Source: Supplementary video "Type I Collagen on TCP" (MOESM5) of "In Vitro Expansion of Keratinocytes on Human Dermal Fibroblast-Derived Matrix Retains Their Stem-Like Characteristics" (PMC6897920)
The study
The authors grow primary human neonatal keratinocytes in a defined serum-free, low-calcium medium without feeder cells. They compare three substrates: a cell-free matrix laid down by human dermal fibroblasts, a collagen I coating, and uncoated surfaces. They test how the substrate affects growth, differentiation, cell size and movement.

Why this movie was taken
It is one of six time-lapse movies, covering each substrate on both etched glass coverslips and tissue culture plastic (TCP). This one shows keratinocytes on TCP coated with collagen I, the substrate recommended for this medium. Cells were seeded and left overnight to attach before filming. It is a single field of unlabelled cells in transmitted light (it looks like phase contrast; no fluorescent marker), 10x objective, one image every 15 min. The printed clock runs from 00:00 to 44:00 (hours:minutes) over 177 frames. No scale bar is shown.

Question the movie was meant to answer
How do keratinocytes on collagen-coated plastic move and arrange themselves relative to one another over about two days, and does their movement or appearance change with time?

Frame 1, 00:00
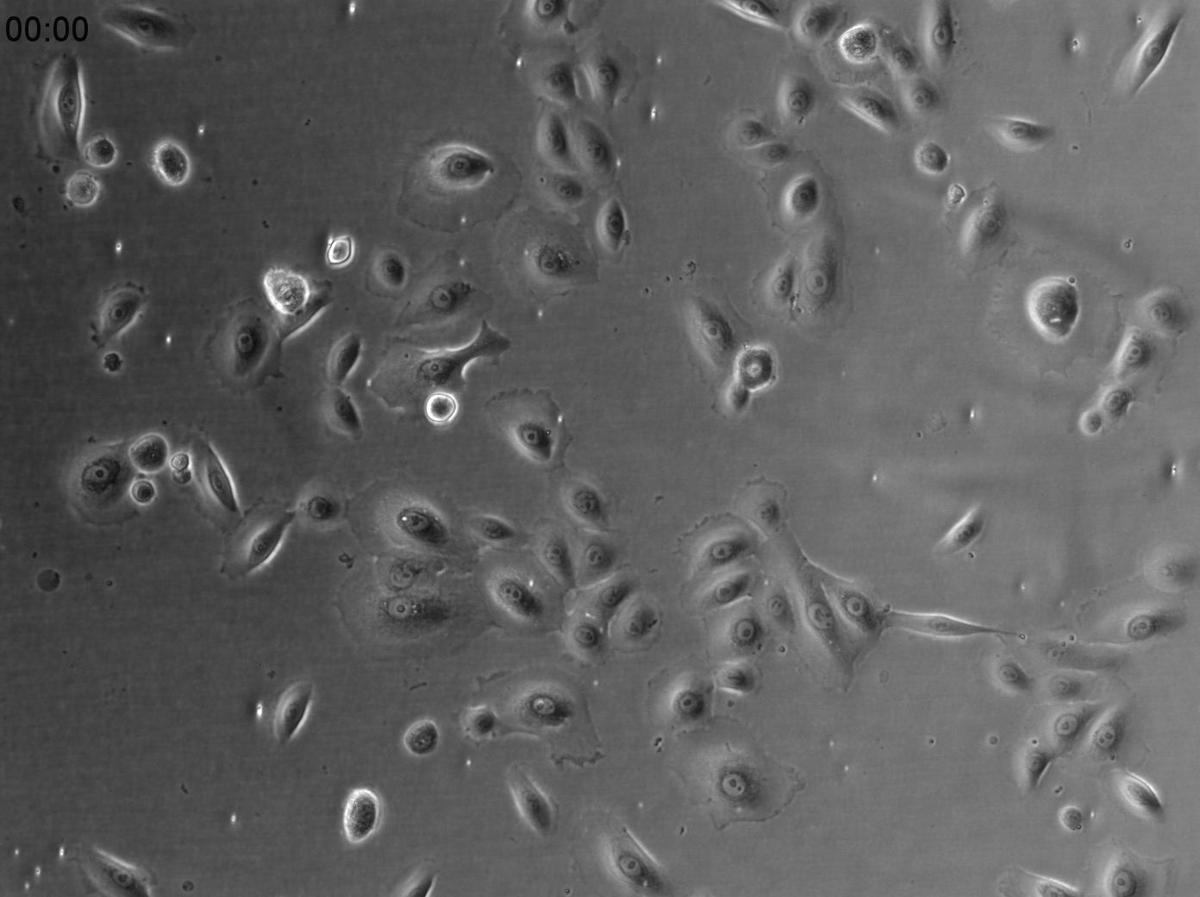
Human neonatal keratinocytes, the epidermal cells that in skin sit on basement membrane, have been plated here on a collagen I coat. Keratinocytes are known to grip collagen I mainly through α2β1 integrin and to lay down their own laminin-332; actin-driven lamellipodia then pull them forward while the rear lets go. Calcium normally lets E-cadherin and desmosomes lock them into a sheet, so in this low-calcium medium contacts should stay weak and cells should be free to crawl and swap neighbours. The movie tests whether they do, and whether that changes over two days of growth or differentiation.

After a night of attachment, most cells have adhered and spread, but the culture is subconfluent and mixed. Many are compact ovals with clear nucleoli; others have flattened into broad, thin lamellae with ruffled margins, perhaps older or more differentiated cells. Several are spindle-shaped or drawn into long tails, as expected of polarised, migrating cells, though one frame cannot show movement. Small groups lie side by side without forming a continuous sheet, leaving much bare collagen. Scattered round, phase-bright cells are poorly attached, dividing or dying; only later frames can separate these.

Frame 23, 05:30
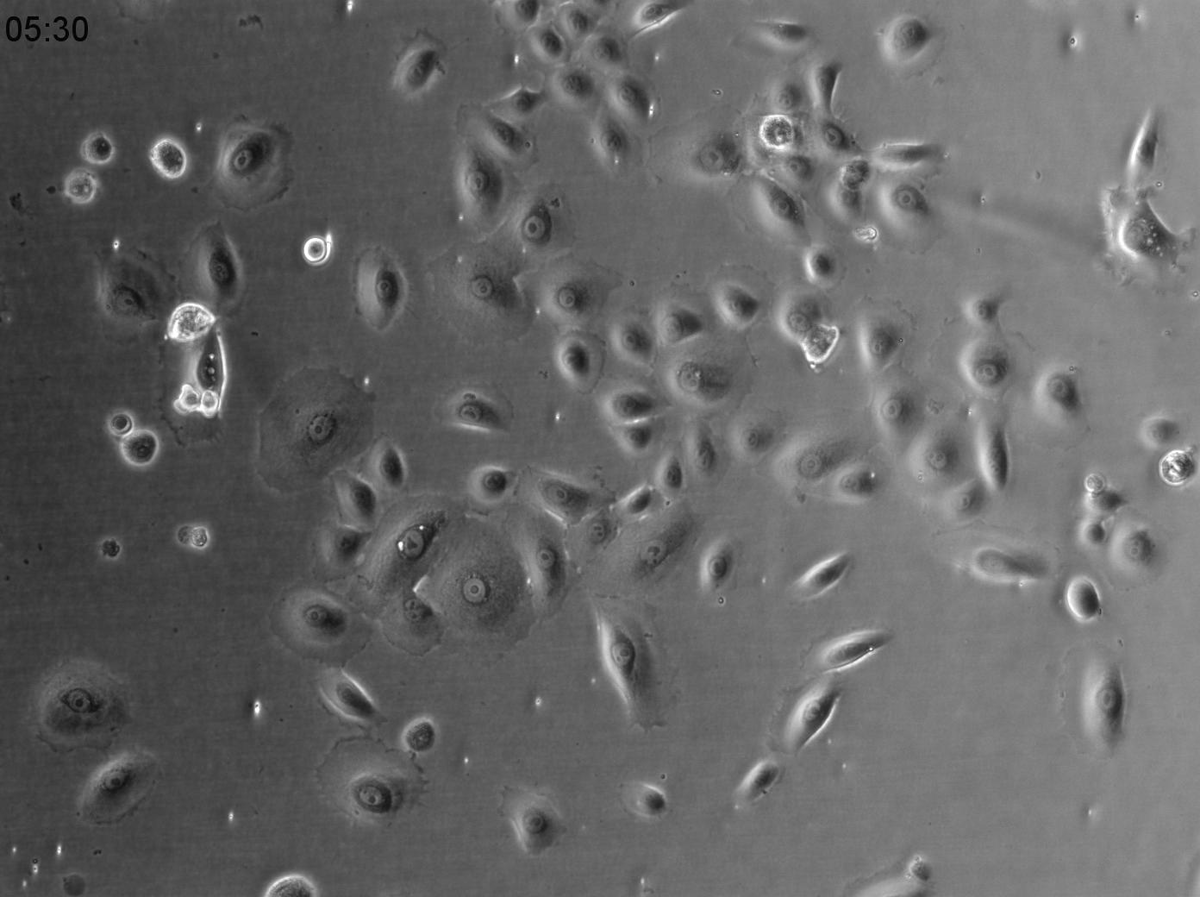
The keratinocytes are crawling vigorously, mostly as individuals, and are already dividing. By 05:30 the compact and spindle cells have left their original groups, and many now lie loosely scattered across collagen that was bare in the middle of the field. Brief contacts that break again fit weak cadherin adhesion in low calcium, probably with fast integrin turnover at the rear.

The bright sphere beside the cell with the long tail is in mitosis: single at 00:00, it is a touching pair at 00:15 and two attached cells by about 00:45. Other rounded cells cleave at 02:30, 03:15 and, twice, at 04:30, each within 15–30 minutes of rounding, and their daughters flatten by the next frame or two. Several other round cells barely move, divide or spread, so they are probably non-viable.

The broad, flat cells behave differently. Three of them stay together throughout, sliding and turning against one another, perhaps because their large adhesive area holds them. The long-tailed cell pulled its tail in within about an hour, became a fan with a concave edge, then spread into a nearly circular, slower cell. So flatness can also be a reversible loss of polarity, not only age or differentiation as I suggested. Near the right edge, a thick-bodied cell with a wide, thin lamella flattens and creeps outward.

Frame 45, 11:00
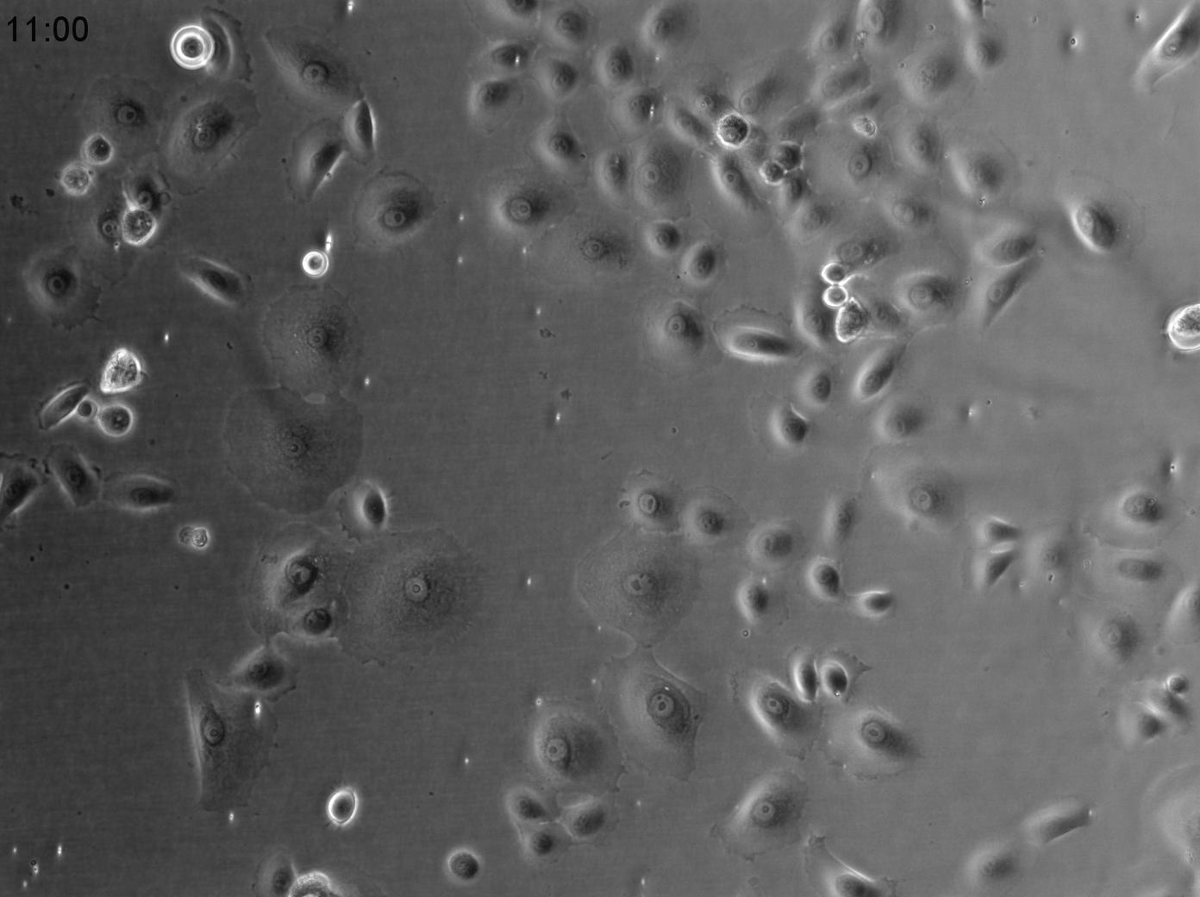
The keratinocytes keep dividing while they migrate. A touching pair of round, phase-bright cells near the lower edge at 08:15 is replaced within an hour by small attached cells, as expected when daughters rebuild adhesions after mitotic rounding. Two touching spheres at 11:00, beside the bright mass in the upper group, may be another pair.

Compact cells still exchange neighbours, but they now cover about a quarter less ground per 15 minutes than in the first five and a half hours. Many have left the middle of the field they had spread into, exposing bare collagen again, which suggests undirected crawling rather than steady outward spread. Why they slow is not shown; one possibility is the laminin-332 matrix that keratinocytes deposit, which can restrain their migration (PMC3341393).

The three broad cells still stay together, and another flat cell has crawled over to a large neighbour and settled edge to edge. Flattening therefore does not abolish movement. The thick-bodied flat cell near the right edge goes further: by about 06:00–07:30 it has contracted into a phase-bright body with three arms, then it stretches out and by 11:15 pulls up compactly at the edge, so one cell passes from broad to branched. Near the left edge, one bright, probably dead mass shifted early while touching live cells, so they may have pulled it along.

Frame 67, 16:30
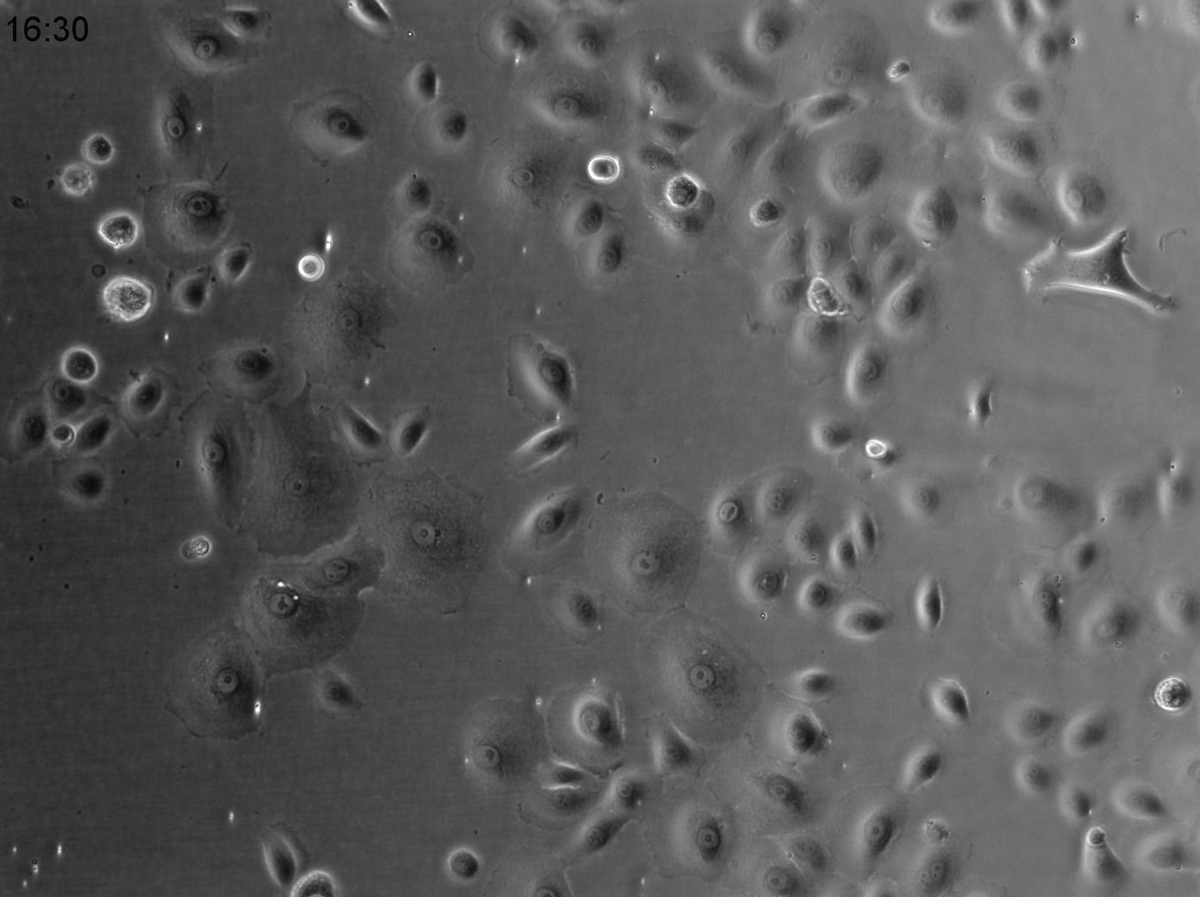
Division has become an obvious part of this culture. The touching spheres beside the upper bright mass are gone by 12:00, with small attached cells in their place, supporting the division suggested earlier. Near the broad cells, one cell rounds by 12:30, is a touching pair at 12:45 and two attached daughters by 13:00, which still lie side by side at 14:00. Further cells round up at 14:45 and 15:30; several re-form as small cells within about an hour, fitting mitosis, in which cells shed most adhesions and daughters regain them. Long-lived granular spheres stay round, so they are more likely dead.

The daughters and compact cells keep crawling as individuals, so proliferation has not produced a sheet, but their steps are now about 40% shorter than in the first hours. Flattening is spreading too: an angular cell in the lower middle becomes broad and rounded, and a long flat cell slides up to join the broad group, probably reflecting lost polarity.

At the right edge, the cell that had pulled up compactly spreads again, comes back fully into view and puts out three arms. It is the cell that began as a thick body in a broad, thin lamella, so it is more likely a keratinocyte changing between flat and contracted states than a contaminating fibroblast, although no marker confirms this.

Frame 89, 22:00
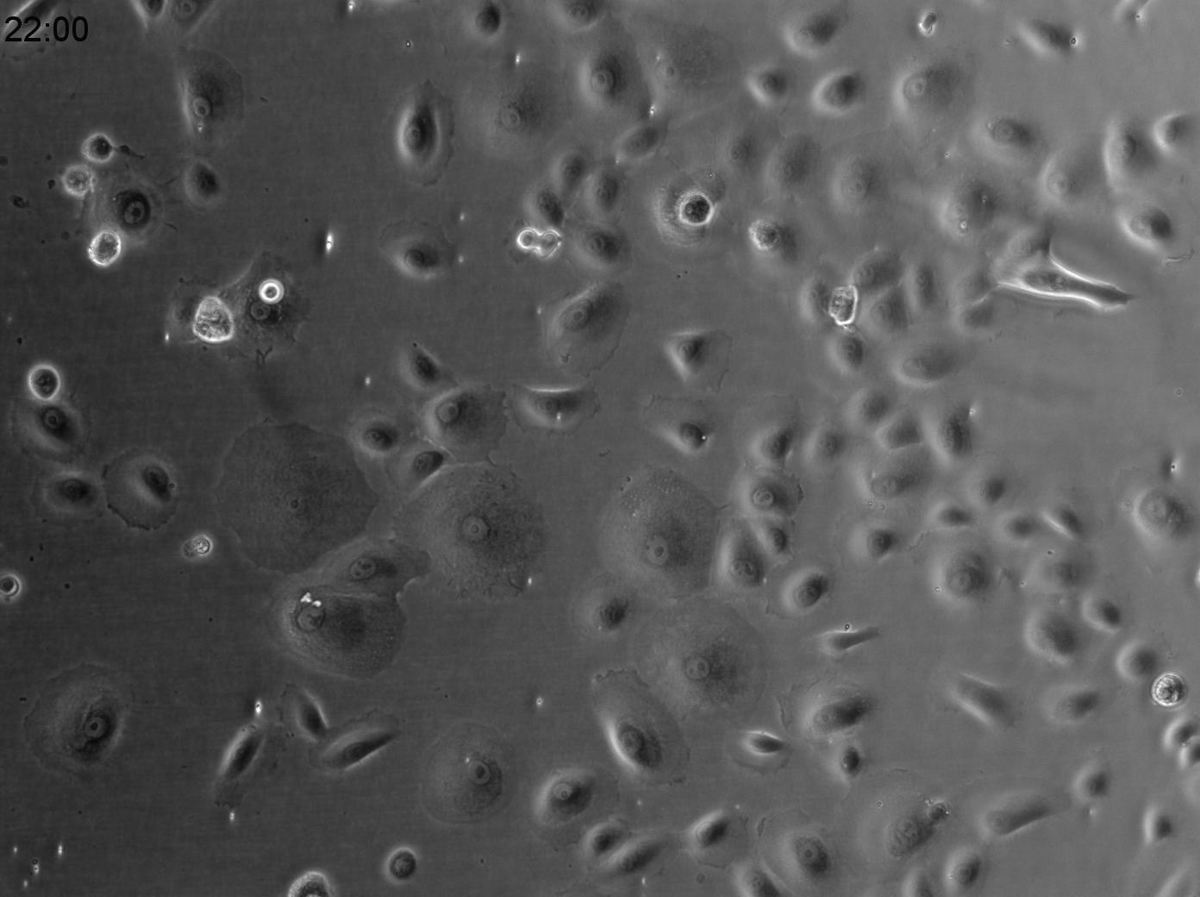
The keratinocytes are still proliferating without forming a sheet. Two smooth, phase-bright cells at 20:15, low among the compact cells, are each replaced by a pair of small attached cells by 21:00, and those daughters have separated by 22:00. Mitotic rounding and re-adhesion therefore fit within about two hours, and sisters part quickly, as weak cadherin contacts in low calcium would allow. A bright dumbbell at 22:00 is probably another dividing cell.

Broad cells differ in how long they stay together. The core of the flat group persists, but the long flat cell that had joined it leaves, and a broad neighbour crawls well away across bare collagen. Their contacts are thus reversible, and large size does not prevent migration.

One flat cell narrows, draws out a long tail and moves up beneath a small bright sphere. That sphere and a nearby granular mass shift after 20:15, supporting earlier evidence that crawling cells drag poorly attached, probably dead ones. The branched cell reshapes its arms but travels little, unlike the compact keratinocytes.

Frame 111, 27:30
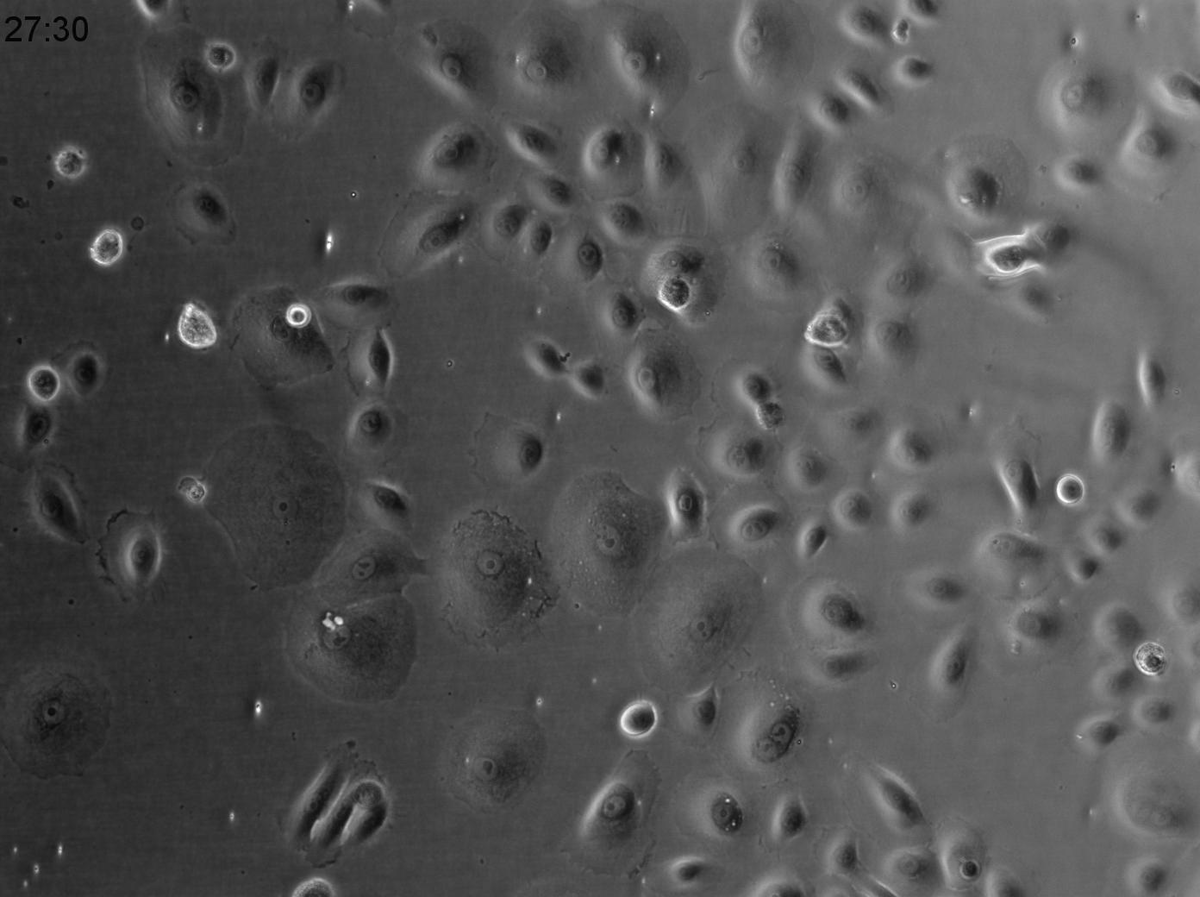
The keratinocytes are still dividing and re-sorting as single cells. The dumbbell at 22:00 is replaced by small attached cells by 23:00, supporting division; two smooth, round, phase-bright cells at 27:30 may be entering mitosis. Near the lower left, elongated cells lie well apart at 26:30, then pack side by side by 27:30, so close contacts can form within an hour without producing a sheet.

The flat group exchanges partners too: one core member pulls away from its broad neighbour and meets two other broad cells, weakening the idea that large adhesive area holds the original three together. Another large flat cell, possibly binucleate, crawls steadily more than its own width, so spreading need not abolish polarity.

The flat cell beneath the small sphere contracts by 23:00, then re-spreads. The sphere shifts back and forth with it, while the granular mass is left behind, strengthening the case for passive transport. The branched cell retracts its long arms and becomes compact, probably through actomyosin contraction.

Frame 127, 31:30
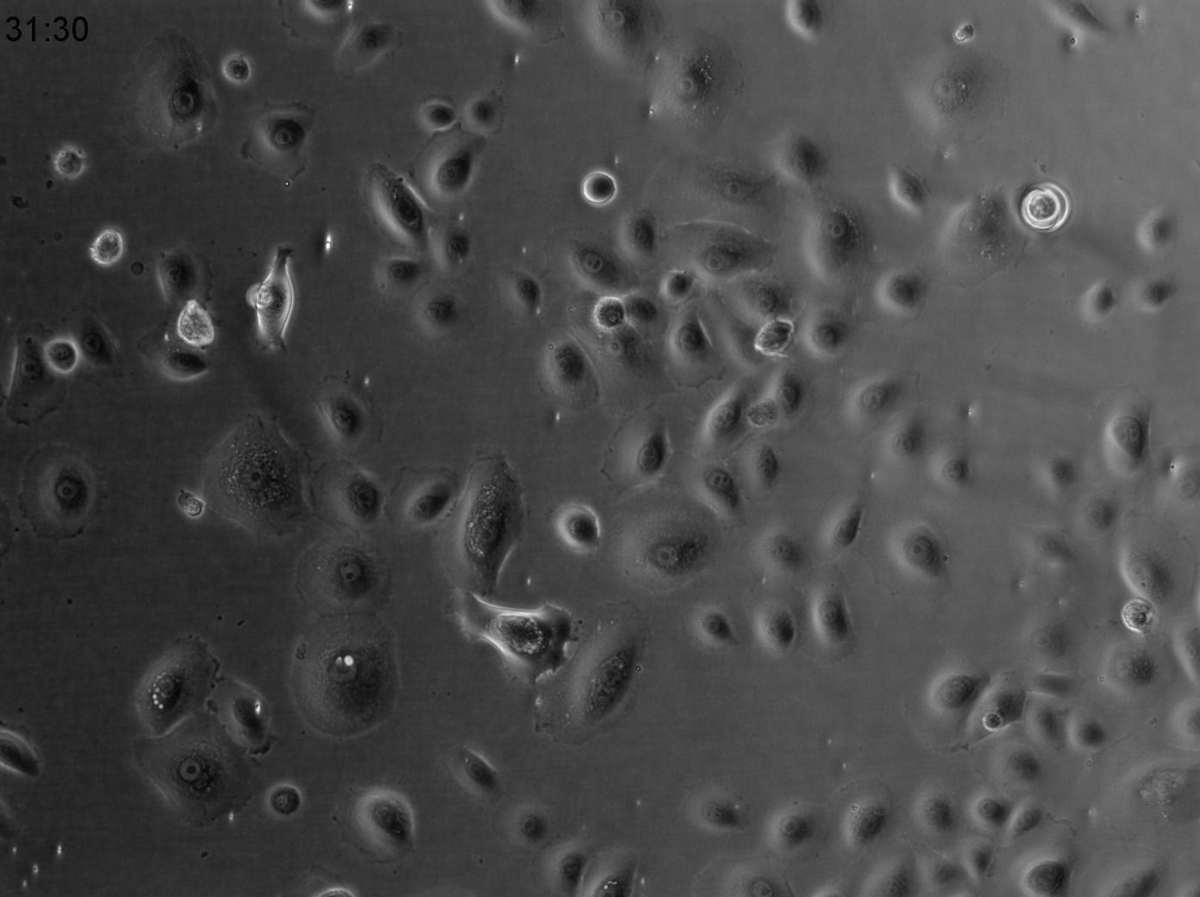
The culture changes state: compact keratinocytes speed up again and several flat cells contract at nearly the same time. Compact cells now cover about a third more ground per 15 minutes than at 11:00–27:00. The flat cell with the ragged margin pulls its edge in by 28:15 and is an angular, phase-bright body by 29:30, still attached at 31:30. Its broad neighbour narrows into an elongated cell, and the flat cell under the small sphere becomes a bright spindle, the sphere still on it. The largest flat cell shrinks to roughly half its area between 28:45 and 31:15 while bright granules gather around its nucleus, and other broad cells turn granular too. Actomyosin tension probably exceeds peripheral adhesion, and thickening may crowd vesicles together, though early damage is possible. Compact cells also quicken at about this clock time in the companion uncoated and fibroblast-matrix plastic movies, which favours a shared trigger, such as a change of medium or temperature, over collagen itself; nothing here identifies it.

The branched cell rounds fully by 28:45 and stays spherical. Nearly three hours exceeds the mitoses seen here, so it is probably detaching or dying, although delayed mitosis remains possible.

Division continues: both round cells at 27:30 are gone by 28:15, with small attached cells nearby, and a sphere at 30:45 gives way to a small pair by 31:30. The elongated cells packed together at 27:30 separate within 45 minutes, so even tight contacts remain transient.

